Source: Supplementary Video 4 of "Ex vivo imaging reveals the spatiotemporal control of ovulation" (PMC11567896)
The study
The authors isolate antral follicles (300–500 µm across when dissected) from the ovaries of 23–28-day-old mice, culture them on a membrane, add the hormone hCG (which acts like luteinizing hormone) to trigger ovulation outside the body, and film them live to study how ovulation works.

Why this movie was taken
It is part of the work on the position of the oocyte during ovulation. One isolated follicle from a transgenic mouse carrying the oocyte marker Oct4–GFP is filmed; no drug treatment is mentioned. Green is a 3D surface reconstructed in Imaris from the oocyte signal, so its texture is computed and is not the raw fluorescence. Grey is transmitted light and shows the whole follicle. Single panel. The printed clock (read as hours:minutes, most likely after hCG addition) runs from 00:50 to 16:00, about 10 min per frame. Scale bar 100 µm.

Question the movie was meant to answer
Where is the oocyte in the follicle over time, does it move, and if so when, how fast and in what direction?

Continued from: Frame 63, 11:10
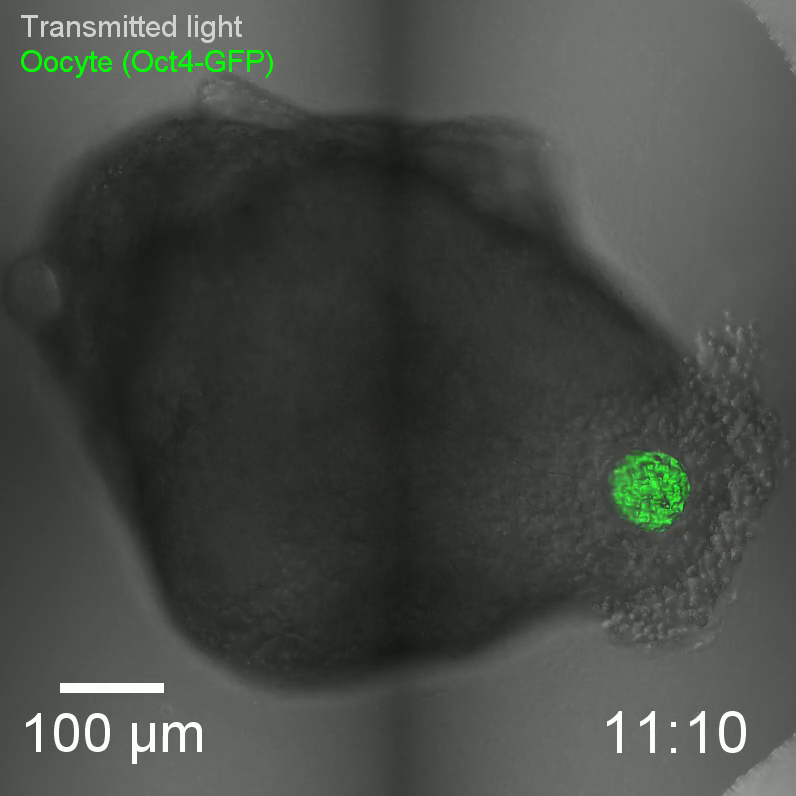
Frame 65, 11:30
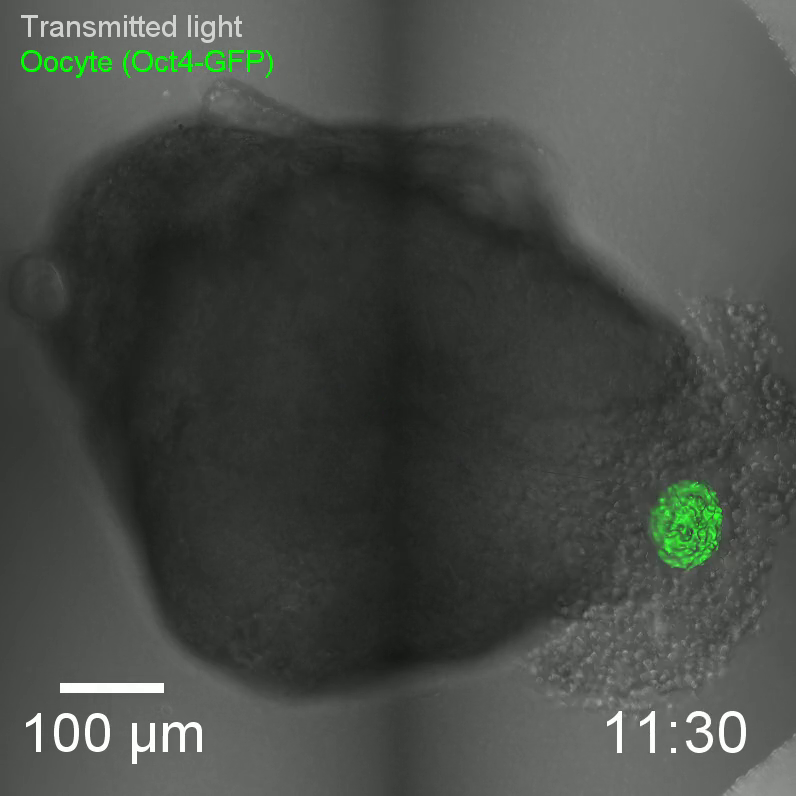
The oocyte has now passed through the rupture site, but its ejection is slowing sharply. The Oct4–GFP oocyte moves about 35 µm by 11:20 and only about 20 µm in the next ten minutes, down from 110 µm, and its centre now lies roughly 60–70 µm beyond the line between the torn wall edges. It remains embedded in the expelled cells, which still connect back to the follicle, so it is outside the wall but not free.

The follicle keeps discharging cells: the spilled mass runs past the edge of view and spreads back along the neighbouring flank. The oocyte veers toward this side lobe, so it still seems carried by the flow. The wall under the attached tissue moves in by about 14 µm, but the free rear wall, away from both the mouth and that tissue, bulges out by about 8 µm. The follicle is therefore changing shape rather than shrinking evenly; the flattened rear wall may be springing back as tension is released. Falling pressure and drag from cohesive matrix could each slow the oocyte.

The oocyte surface becomes about 20–25% longer than wide. Mild shear or compression could cause this, although refitting the computed surface could too.

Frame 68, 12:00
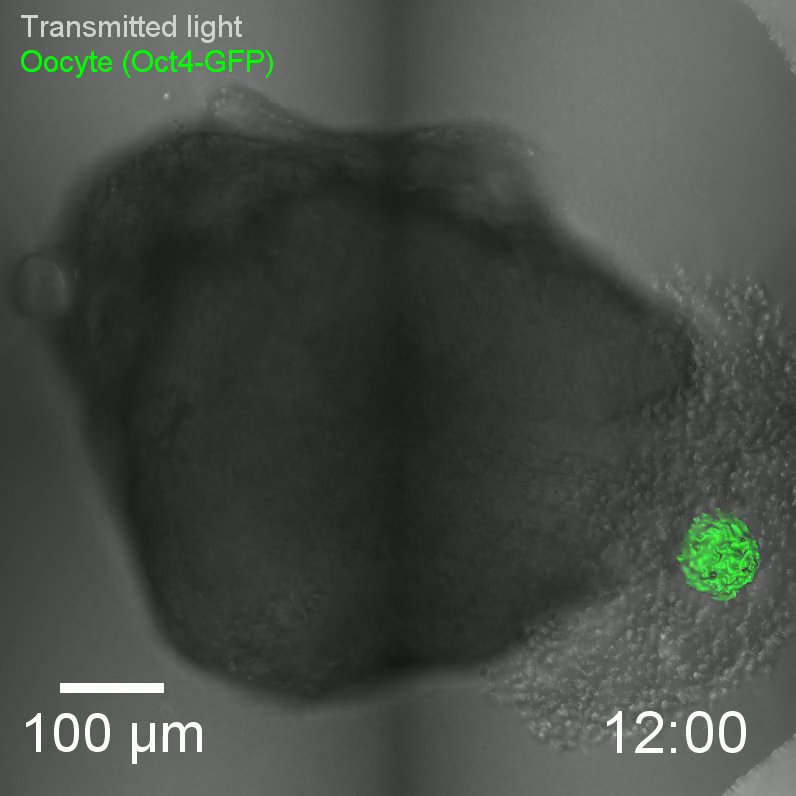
The ruptured follicle keeps pushing material out, but it is now oozing rather than surging. The Oct4–GFP oocyte moves about 45 µm in 30 minutes, averaging 1.5 µm per minute against 11 µm per minute near rupture. It slows through 11:50, then takes a larger step of roughly 23 µm, so some driving force remains. The torn upper edge stays almost still, so this is real outward travel; the oocyte's centre is now roughly 100 µm beyond the mouth.

Expelled cells spread another 40 µm or so back along the lower flank. The wall under the attached tissue moves in by another 5–10 µm while the free rear wall bulges out by about 10 µm, so the emptied body is still reshaping. Residual theca tension, elastic recoil or swelling of the hydrated matrix could each drive this slow flow; uniform squeezing is less likely. The mass remains continuous with the follicle, and the oocyte stays embedded among the cells, probably held by sticky cumulus matrix. Its computed surface looks somewhat rounder, suggesting that any earlier deformation was mild or a fitting artefact.

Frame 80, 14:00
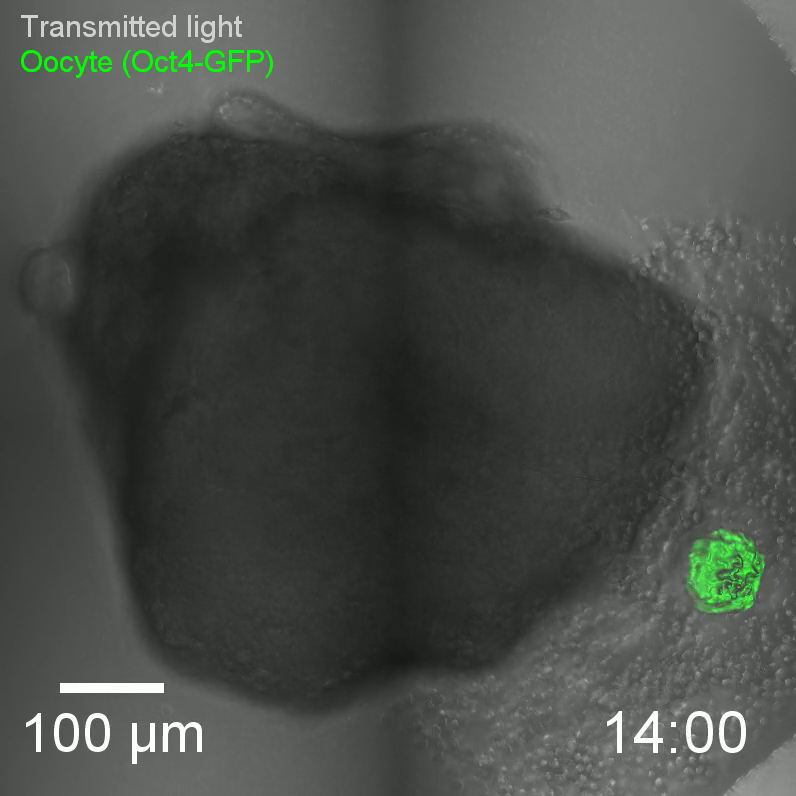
The oocyte's ejection has effectively ended, while the cells expelled with it keep spreading. The Oct4–GFP oocyte drifts about 15 µm, nearly all before 13:00, then stays within a few micrometres of one place. It lies well outside the follicle but among surrounding cells, so the driving pressure is probably spent and sticky matrix may be holding it.

The expelled cells extend roughly 50 µm along the upper flank and farther along the lower one, even after the oocyte stops. This spread no longer needs ejection from the follicle: swelling matrix, settling or crawling on the membrane could each produce it. Near the mouth, the texture becomes streaked, perhaps as cells and matrix stretch or align.

Dense tissue now fills the formerly pale, indented mouth, giving a continuous convex edge, mostly by 13:20. Residual granulosa may be bulging into the gap, or the lips may be drawing together; in the dextran-filled follicle of this study, thick mural granulosa closes around a collapsing cavity after egg release. Neither proves that the wall has resealed here. The wall under the attached tissue shifts inward by less than 10 µm, while the free rear wall moves outward by about 10–15 µm until roughly 13:30. The remnant is thus relaxing into a blockier shape, with little sign of strong contraction.

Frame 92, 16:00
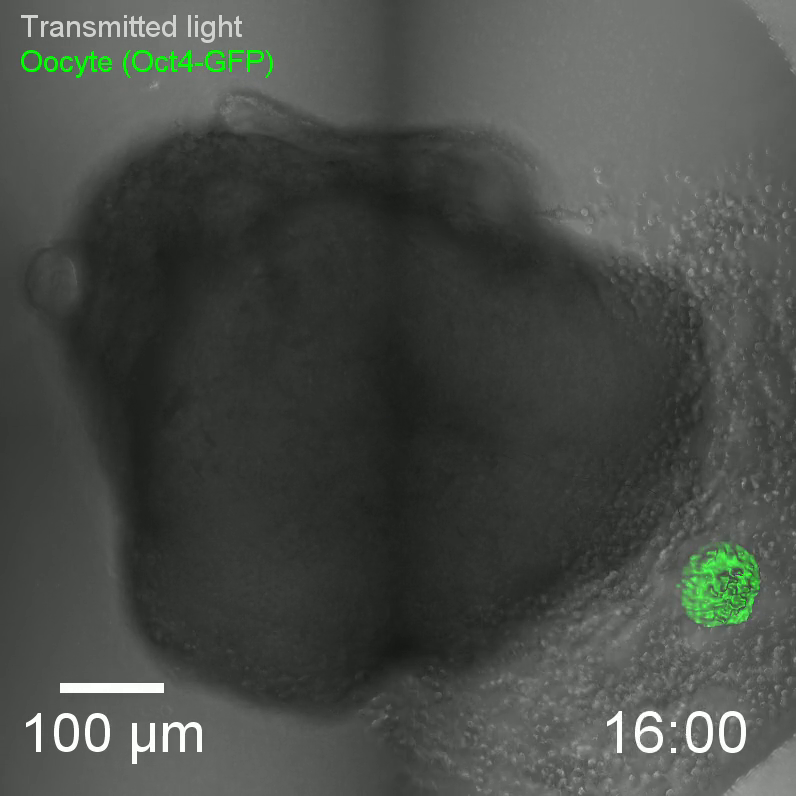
Ovulation is over, and the expelled cells are now spreading around the emptied follicle. They creep roughly 50 µm farther along both flanks and speckle the edge of the dark body near the mouth, as if spreading over its surface, though a focus change could add to this. The individual rounded cells look more separate at the upper margin, consistent with granulosa cells crawling or with matrix loosening between them.

The Oct4–GFP oocyte holds nearly still until 15:30, then drifts about 10 µm alongside the follicle in half an hour, no farther from it. This is roughly 30 times slower than near rupture. The expelled cells beside it shift at the same time while the follicle stays put, so its surroundings are probably dragging it. The wall hardly moves, so renewed contraction is unlikely to be the cause.

Overall, the oocyte stayed near the projected centre for almost ten hours, then left by fast flow from about 10:40 to 11:10, beginning just before the visible break. In mice, the residual follicle would luteinize and the egg reach metaphase II; neither is visible here.

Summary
HCG acts on mural granulosa and theca cells, which are known to relay it to the cumulus and oocyte. The follicle then behaves as a pressurised sac. Its body widened from about 520 µm at 00:50 to 615 µm by 07:10, with a near-pause from about 02:20 to 03:40, probably as hyaluronan-rich matrix drew in water, while the Oct4–GFP oocyte stayed near the projected centre. After about 08:10 the wall drew in, most likely through contraction of theca smooth-muscle-like cells, and from 10:20 one corner bulged over a pale, grainy region opposite the attached tissue. The contents surged toward it, and the wall visibly broke between 10:50 and 11:00; clear fluid could have leaked earlier unseen. Probable granulosa cells led the way, and the oocyte followed, reaching the mouth at 11:10 and clearing it by 11:30. Slower oozing carried it on until about 13:00, while the emptied follicle changed shape: the wall under the attached tissue moved in and the free rear wall bulged out. Expelled cells kept spreading to 16:00, while dense tissue filled the mouth. Matrix, contraction and wall proteolysis were not imaged directly, so these causes are inferred.

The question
The oocyte lay near the projected centre for almost ten hours (00:50 to 10:30), and most of its small shifts followed the follicle's own swelling and contraction. It then moved toward the bulging corner: about 25 µm by 10:40, mostly in the last ten minutes, about 40 µm by 10:50, and about 110 µm in each of the next two intervals, roughly 11 µm per minute. It slowed sharply outside. The movie therefore answers timing, speed and direction clearly in projection, best at 10:40–11:10. It answers position only partly, because depth is not shown: a central projection could hide an oocyte near the upper or lower wall. The computed surface narrowed from about 75 to 65 µm by 09:00 and widened again as the oocyte left, so signal loss or depth affects it and its size is not a reliable measure of the cell. One follicle cannot show how general this is.

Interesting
First, two areas of the free side turned pale by 07:10, but only the one at the future rupture site kept brightening, and it stood apart by about 09:10, nearly two hours before the break. Local thinning or granulosa loosening may therefore narrow down to one site during early contraction, perhaps influenced by tethering at the opposite side. Confidence is moderate, as optics could contribute. Image labelled basement membrane and theca, and remove or reposition the attached tissue.

Second, the oocyte accelerated before a break was visible. Internal flow toward a yielding wall could explain this, but so could a hidden fluid leak: in a dextran-filled follicle from this study, fluid escaped about 25 minutes before cells did. Confidence is moderate. Image faster in 3D with a fluid tracer, and block contraction just before 10:30.

Third, after rupture the free rear wall moved outward by about 30 µm as the mouth filled with dense tissue, mostly by 13:20, and expelled cells spread after the oocyte had almost stopped. This might reflect elastic recoil with early closure and cell crawling, or bulging remnants plus matrix swelling. I am confident of the shape change and spread but not their mechanism. Track labelled granulosa and theca cells, and compare inhibition of actin-driven migration with hyaluronidase after rupture.

